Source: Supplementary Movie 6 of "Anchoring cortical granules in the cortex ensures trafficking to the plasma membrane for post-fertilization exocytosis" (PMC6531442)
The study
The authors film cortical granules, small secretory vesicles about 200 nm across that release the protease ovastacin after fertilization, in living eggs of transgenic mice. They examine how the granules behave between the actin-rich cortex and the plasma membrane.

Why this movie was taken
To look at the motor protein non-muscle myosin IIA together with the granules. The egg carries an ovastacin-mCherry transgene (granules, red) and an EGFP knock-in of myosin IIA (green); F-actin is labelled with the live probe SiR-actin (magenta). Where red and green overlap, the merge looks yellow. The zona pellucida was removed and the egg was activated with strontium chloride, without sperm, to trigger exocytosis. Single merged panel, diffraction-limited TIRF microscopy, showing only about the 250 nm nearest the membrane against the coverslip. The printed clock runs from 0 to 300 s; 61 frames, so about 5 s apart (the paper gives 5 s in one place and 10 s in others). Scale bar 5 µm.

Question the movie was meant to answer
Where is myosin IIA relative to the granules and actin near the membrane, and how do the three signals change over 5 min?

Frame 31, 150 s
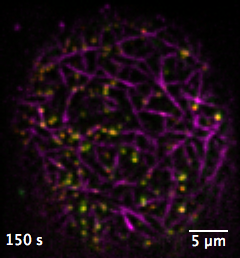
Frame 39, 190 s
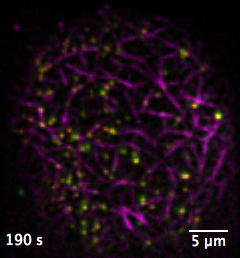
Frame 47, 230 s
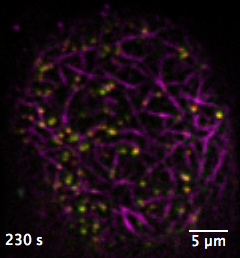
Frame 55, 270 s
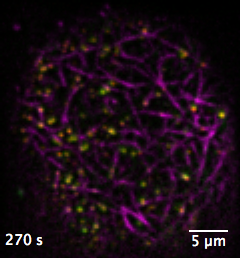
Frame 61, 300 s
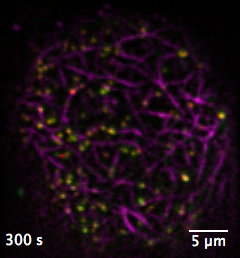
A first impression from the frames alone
A granule stops beside actin for about 25 s, then loses most of its signal and leaves an ovastacin remnant with little myosin. Seen: after the jump the granule is bright in both signals from 230 to 255 s. By 265 s only a small ovastacin spot against the bundle remains, and it is still there near 300 s, while the weaker neighbour is distinct again. Inference: the order of jump, pause, abrupt loss and stable remnant is what partial exocytosis with retained ovastacin could look like, with myosin leaving at the same time. Departure of one member of a cluster is equally possible. It is one of the best single-granule fusion candidates in the movie, and it comes well before the bulk secretion reported for strontium-activated eggs.

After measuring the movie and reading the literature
Egg granule dims much as it once brightened
One secretory granule in a mouse egg lost about two thirds of its glow within 10 seconds, but the same granule had begun the movie even dimmer and brightened as fast, so the loss may be a small move away from the surface and is not evidence that it released its contents.

A cortical granule that has fused should lose cargo for good; one that sinks out of the thin TIRF light should dim and be able to brighten again. Which happened here cannot be settled from this movie: depth was not measured and no reporter marks fusion. What can be tested is whether the loss needs fusion, and it does not.

The first reader's description holds for this one granule. It jumps at 225-230 s, sits beside a curved actin bundle, bright in ovastacin and myosin IIA until 255 s, then falls to about 37% and 28% of that brightness in 5-10 s. A small spot remains to 300 s. Its site had been empty, and no bright spot appears nearby afterwards. Bleaching and focus do not explain it.

The granule's own past weakens the fusion reading. It starts the movie at red 40 and reaches 78-145 by frames 6-8, in both channels. That dim spot is the same granule, because its site empties when the granule moves off. The supposed remnant, 58-77, is brighter than this start. It also shifts about 0.35 µm and partly rises. No halo forms, although clipped pixels could hide a flash. Green over red ends at 0.73, close to the early dim phase at 0.78, so a separate loss of myosin is not shown. Drops do not outnumber rises: 10 and 12 here, 16 and 15 in Movie 4.

Three results go against simple retreat. Only 2 of 8 testable drops recovered above 60%, and this one did not. Green should change more than red with depth, but did so in only 2 of 10 drops and 2 of 12 rises, so I do not use the colour shift. The early dim spot was broader than the remnant. A granule could also approach and fuse later. I therefore put retreat at about 60% and partial exocytosis at about 18%.

The source paper states the same ambiguity for vanishing granules and favours exocytosis. Its Figure 4b lower inset very probably follows this granule: the drawn box maps to an empty area, and one 31 px lower matches. It looks gone at 250 s there because it jumped out of the crop. Brightness as axial position is established in chromaffin cells (PMC3349663). What remains is a modest caution from one granule: large, fast dimming need not be secretion. A pH-sensitive ovastacin reporter or external lectin would decide.

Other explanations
1. Partial exocytosis with retained ovastacin, myosin leaving together: about 18%. For: fast loss, incomplete recovery, compact remnant that stays; retained cargo after transient fusion is known in Weibel-Palade bodies. Against: no halo or spread, movement during the loss, later partial rise, and published onset 16±6 min in ovulated eggs or cortical decline at 10-20 min. The movie's own delay after strontium is not given, so timing is weak evidence.
2. The bright object was two or more granules and one went into depth: about 12%. For: one compact remnant stayed. Against: it moved as one spot for over 200 s. If true this is movement, not release.
3. Bright granule left in the plane: about 3%; nothing bright within 30 px in frames 54-57, though 5 s gaps allow a longer jump.
4. Bleaching, focus or lamp change: about 2%.
5. Unresolved or other: about 5%.
Selective loss of myosin is not supported as a separate event: green/red returned to 0.73 against 0.78 early.

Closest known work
PMC6531442 (opened, source; nearest): same movie; appearing and vanishing granules and the exocytosis-or-retreat ambiguity are stated. Left as new: one granule followed through dim, bright and dim again in two channels, and the reading of the Fig. 4b inset.
PMC3349663 (opened): chromaffin granules in TIRF, brightness used as axial position, visitors and undocking. Same kind of explanation; different cell.
PMC4169479 (opened): Weibel-Palade bodies keep cargo after transient fusion. Same as the first reader's reading; there with fusion evidence, absent here.
PMC6310882 (opened): strontium-activated mouse eggs, lectin readout, onset 16±6 min. Same stimulus; population signal.
PMC5187413 (opened): mouse cortical granules bound to and moved along actin by myosin Va. Same actin-linked motion; no near-membrane retreat.
PMC4359923 (abstract only): myosin II recruited to fused lamellar bodies, opposite to myosin leaving.

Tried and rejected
Green/red shift as a sign of retreat: came out against in general (2 of 10 drops, 2 of 12 rises), so withdrawn. Recovery after drops: 2 of 8 testable, not this one. Early dim spot as a separate resident: rejected, site empties. Flash or lateral spread: none, but red clipped in frames 47 and 51. Escape in the plane: none found. Pre-existing remnant: site empty before. Bleaching, focus, repeated frames: rejected. Green fits in frames 3-5 slipped to a neighbour, so early green was read at the red position. Excess of drops over rises: none. First step search in Movies 4 and 5 was too strict; the looser one is near noise in Movie 5.

